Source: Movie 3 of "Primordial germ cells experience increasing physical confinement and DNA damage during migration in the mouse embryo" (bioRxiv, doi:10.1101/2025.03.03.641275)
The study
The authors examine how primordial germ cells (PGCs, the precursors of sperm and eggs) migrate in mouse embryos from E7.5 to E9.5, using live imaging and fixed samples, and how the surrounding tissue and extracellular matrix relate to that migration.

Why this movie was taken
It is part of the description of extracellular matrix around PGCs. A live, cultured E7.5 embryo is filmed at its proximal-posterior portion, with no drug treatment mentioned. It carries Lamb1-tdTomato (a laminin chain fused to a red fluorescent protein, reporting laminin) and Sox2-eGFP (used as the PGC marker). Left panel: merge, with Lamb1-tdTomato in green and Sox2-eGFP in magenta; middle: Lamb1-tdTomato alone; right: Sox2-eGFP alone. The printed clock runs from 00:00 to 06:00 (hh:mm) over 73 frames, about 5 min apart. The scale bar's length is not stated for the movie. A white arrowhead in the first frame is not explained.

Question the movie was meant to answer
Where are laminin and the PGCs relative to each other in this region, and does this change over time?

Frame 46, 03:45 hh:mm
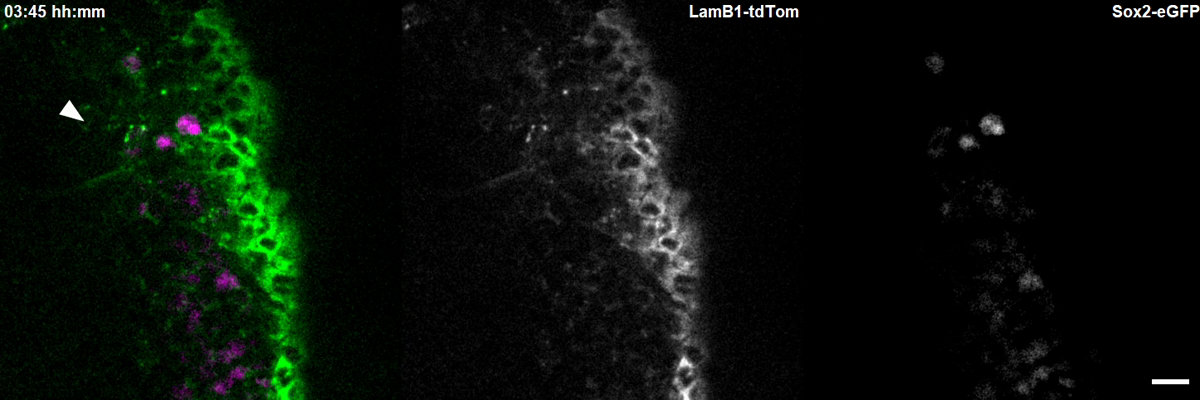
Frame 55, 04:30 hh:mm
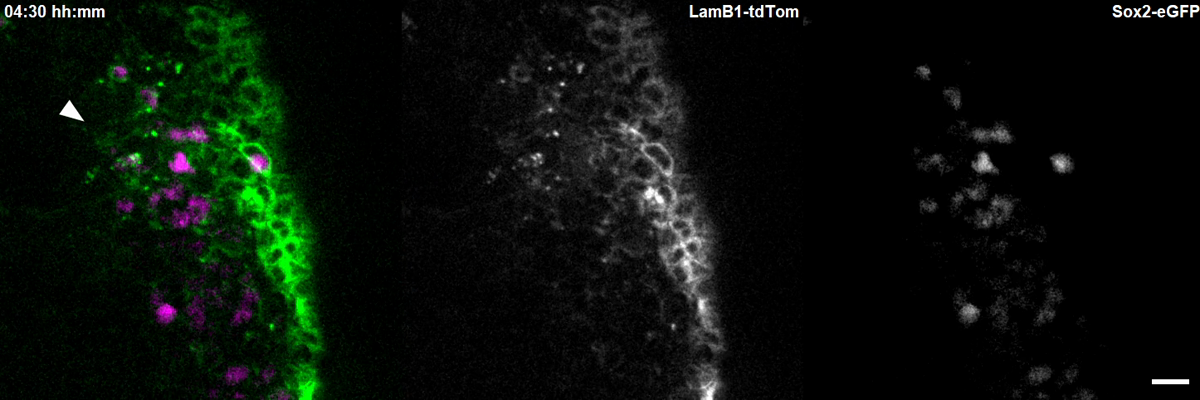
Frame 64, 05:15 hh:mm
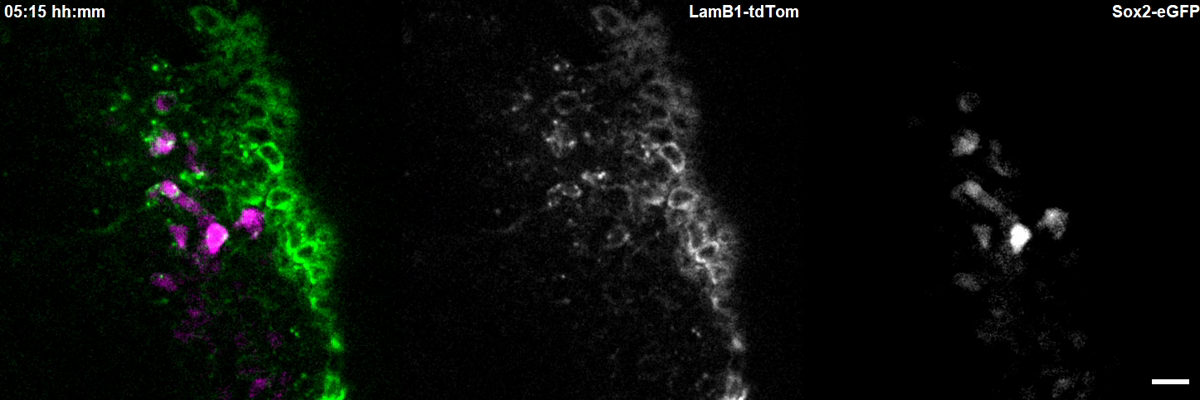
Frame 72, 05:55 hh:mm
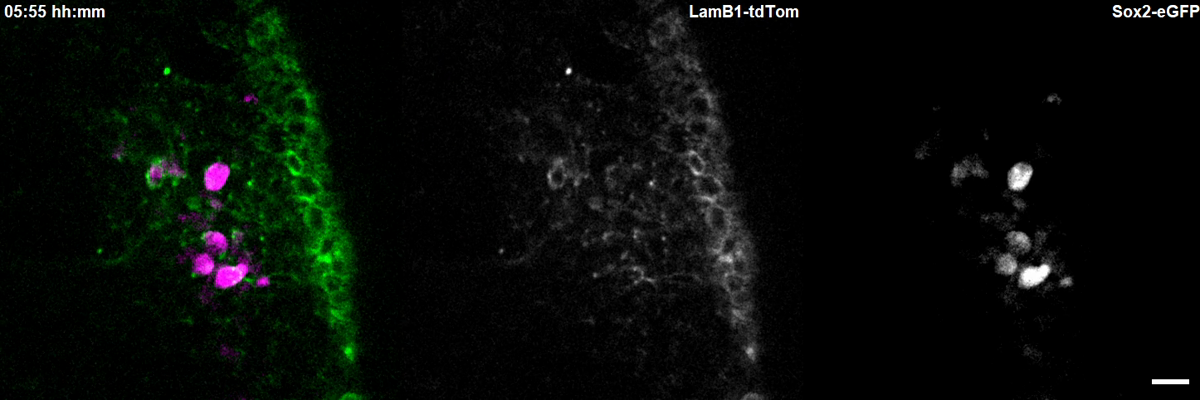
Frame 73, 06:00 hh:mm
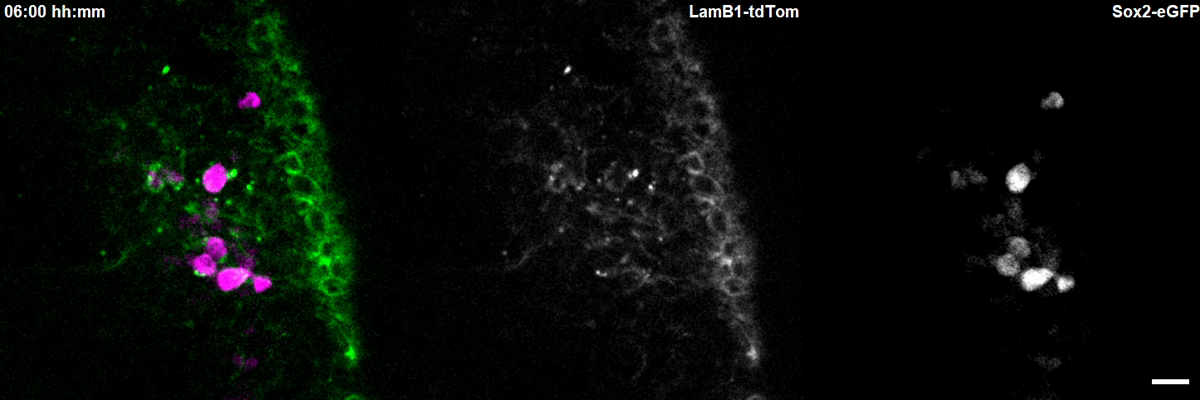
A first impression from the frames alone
A very bright Sox2-positive cell leaves the endoderm margin inward and distally. Frames: the cell overlaps a Lamb1-outlined endoderm cell at 04:30, slides distally past it, puts out an inward bulge near 04:55-05:00, becomes angular with inward points at 05:05, and lies inside the layer by 05:10-05:15. The nearby outlined endoderm cell moves much less. Knowledge: PGCs at this stage are usually described as moving into the hindgut endoderm. Inference: this outward-to-inward step may be probing, failed insertion or reversal, showing that the endoderm can be left as well as entered. True insertion is not resolved in one section.

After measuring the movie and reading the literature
Germ cell slips inward from endoderm edge
In one live mouse embryo, a single bright cell, probably a precursor germ cell, appears at the outer cell layer, moves along it and ends up just inside it within 45 minutes; the paper already describes such back-and-forth movement, and this movie shows only part of one event.

Mouse PGCs move from mesoderm into the outer endoderm around E7.5. The first reader saw one very bright Sox2-eGFP cell doing the opposite. What the movie cannot settle comes first: it is one optical section without a membrane or basement-membrane label, so residence in the epithelium, and hence true exit, is untested. The count is one followed cell in one embryo; a second cell at the proximal margin in frames 50-51 fades and cannot be classified.

The track is real. The cell appears at frame 55 in line with the endoderm, moves 54 px distally by frame 64 and is gone at 65. Endoderm landmarks shift outward 13-14 px and hardly distally. Against them the cell goes from on the line to about 36 px inside, roughly 19 um if the scale inferred from Fig. 2e is right. It rounds, elongates, and puts out a knobbed inner process at frames 60-61.

Several measurements go against a simple exit. Its own leftward motion is 9 px; the rest comes from travel along a slanted layer and outward movement of the endoderm. Its GFP rises ninefold and falls again, so it crosses the plane. At frames 55-58 Lamb1 contours persist under it. Its saturated area is larger than that of the endodermal PGCs plotted in Supplementary Fig. 1b.

In favour, from frames 59 to 63 it occupies a hole in formerly bright Lamb1 signal that partly refills. In frames 46-69 such dips occur only beneath this cell, although three GFP-negative points show one elsewhere in the movie. I therefore put departure from the endoderm margin at about 55% and an oblique crossing by a basal cell at about 37%. No entry or re-entry is recorded, so probing, failed insertion and reversal cannot be distinguished.

The general idea is not new. The paper states that E7.5 PGCs enter the endoderm, occasionally exit and re-enter, shows one in Fig. 3c and plots surface distance for individual PGCs in Fig. 3d. Its explanation, a basement membrane still thin and discontinuous at E7.5, is measured in Supplementary Fig. 3. The published version, the nearest known work, keeps this. This cell itself appears unmarked in Fig. 2e. The other movies opened are E9.5 explants and cannot test repetition.

What is left is a Lamb1 view of one incomplete event, with local laminin displacement of untested cause. Interest is low.

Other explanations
1) The cell was always basal to or beside the endoderm and crossed a curved margin obliquely; the apparent exit is z-travel plus outward tissue shift. For: z-entry and z-loss, small leftward motion, Lamb1 under the disc at 55-58. Against: the Lamb1-poor hole where bright signal had been at 59-62, found in that window only under this cell. About 37%; the decisive test (3D stack) cannot be run.
2) Whole-field drift or focus jump. Against: landmarks tracked at correlation 0.86-0.96 move differently and the disturbance is local. About 3%.
3) A dying or fragmenting Sox2-positive cell being lost from the layer. For: unusual brightness and size, irregular outline, small remnants at 64-66. Against: no fragment cloud; z-exit predicts the same fading. About 5%.
4) Saturation affects apparent size and brightness, not the centroid path.

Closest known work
Nearest: PMC12998503 (passages read; published version of this preprint): same stage, marker and phenomenon (entry, exit, re-entry; Fig. 3G-H). Differs: 3D light-sheet tracks with nuclei, other embryos. Left as new here: only a Lamb1 view of one incomplete event.
PMC3188585 (passages read): Stella-GFP time-lapse of bisected E7.5 embryos; PGCs move towards posterior/hindgut endoderm, and some distally located PGCs moved the wrong way in Steel-dickie embryos given soluble Steel factor. The passages returned do not describe exit from endoderm.
PMC4754038 (listed in a check, not opened): review.

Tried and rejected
Drift as the full cause: rejected by landmark tracking. Raw distance to outer edge as sole measure: downgraded, a hazy bulge moves the edge. Pure out-of-focus overlay: disfavoured from frame 59 by the laminin hole and its control, not excluded at 55-58. Uniqueness of the laminin dip: rejected, 3 of 18 recovered-dip points in the movie have no GFP. Link to the cell at (220,139) in frames 50-51, which would show entry before exit: unproven across faint frames 52-54. E9.5 explant movies as replicates: wrong stage.

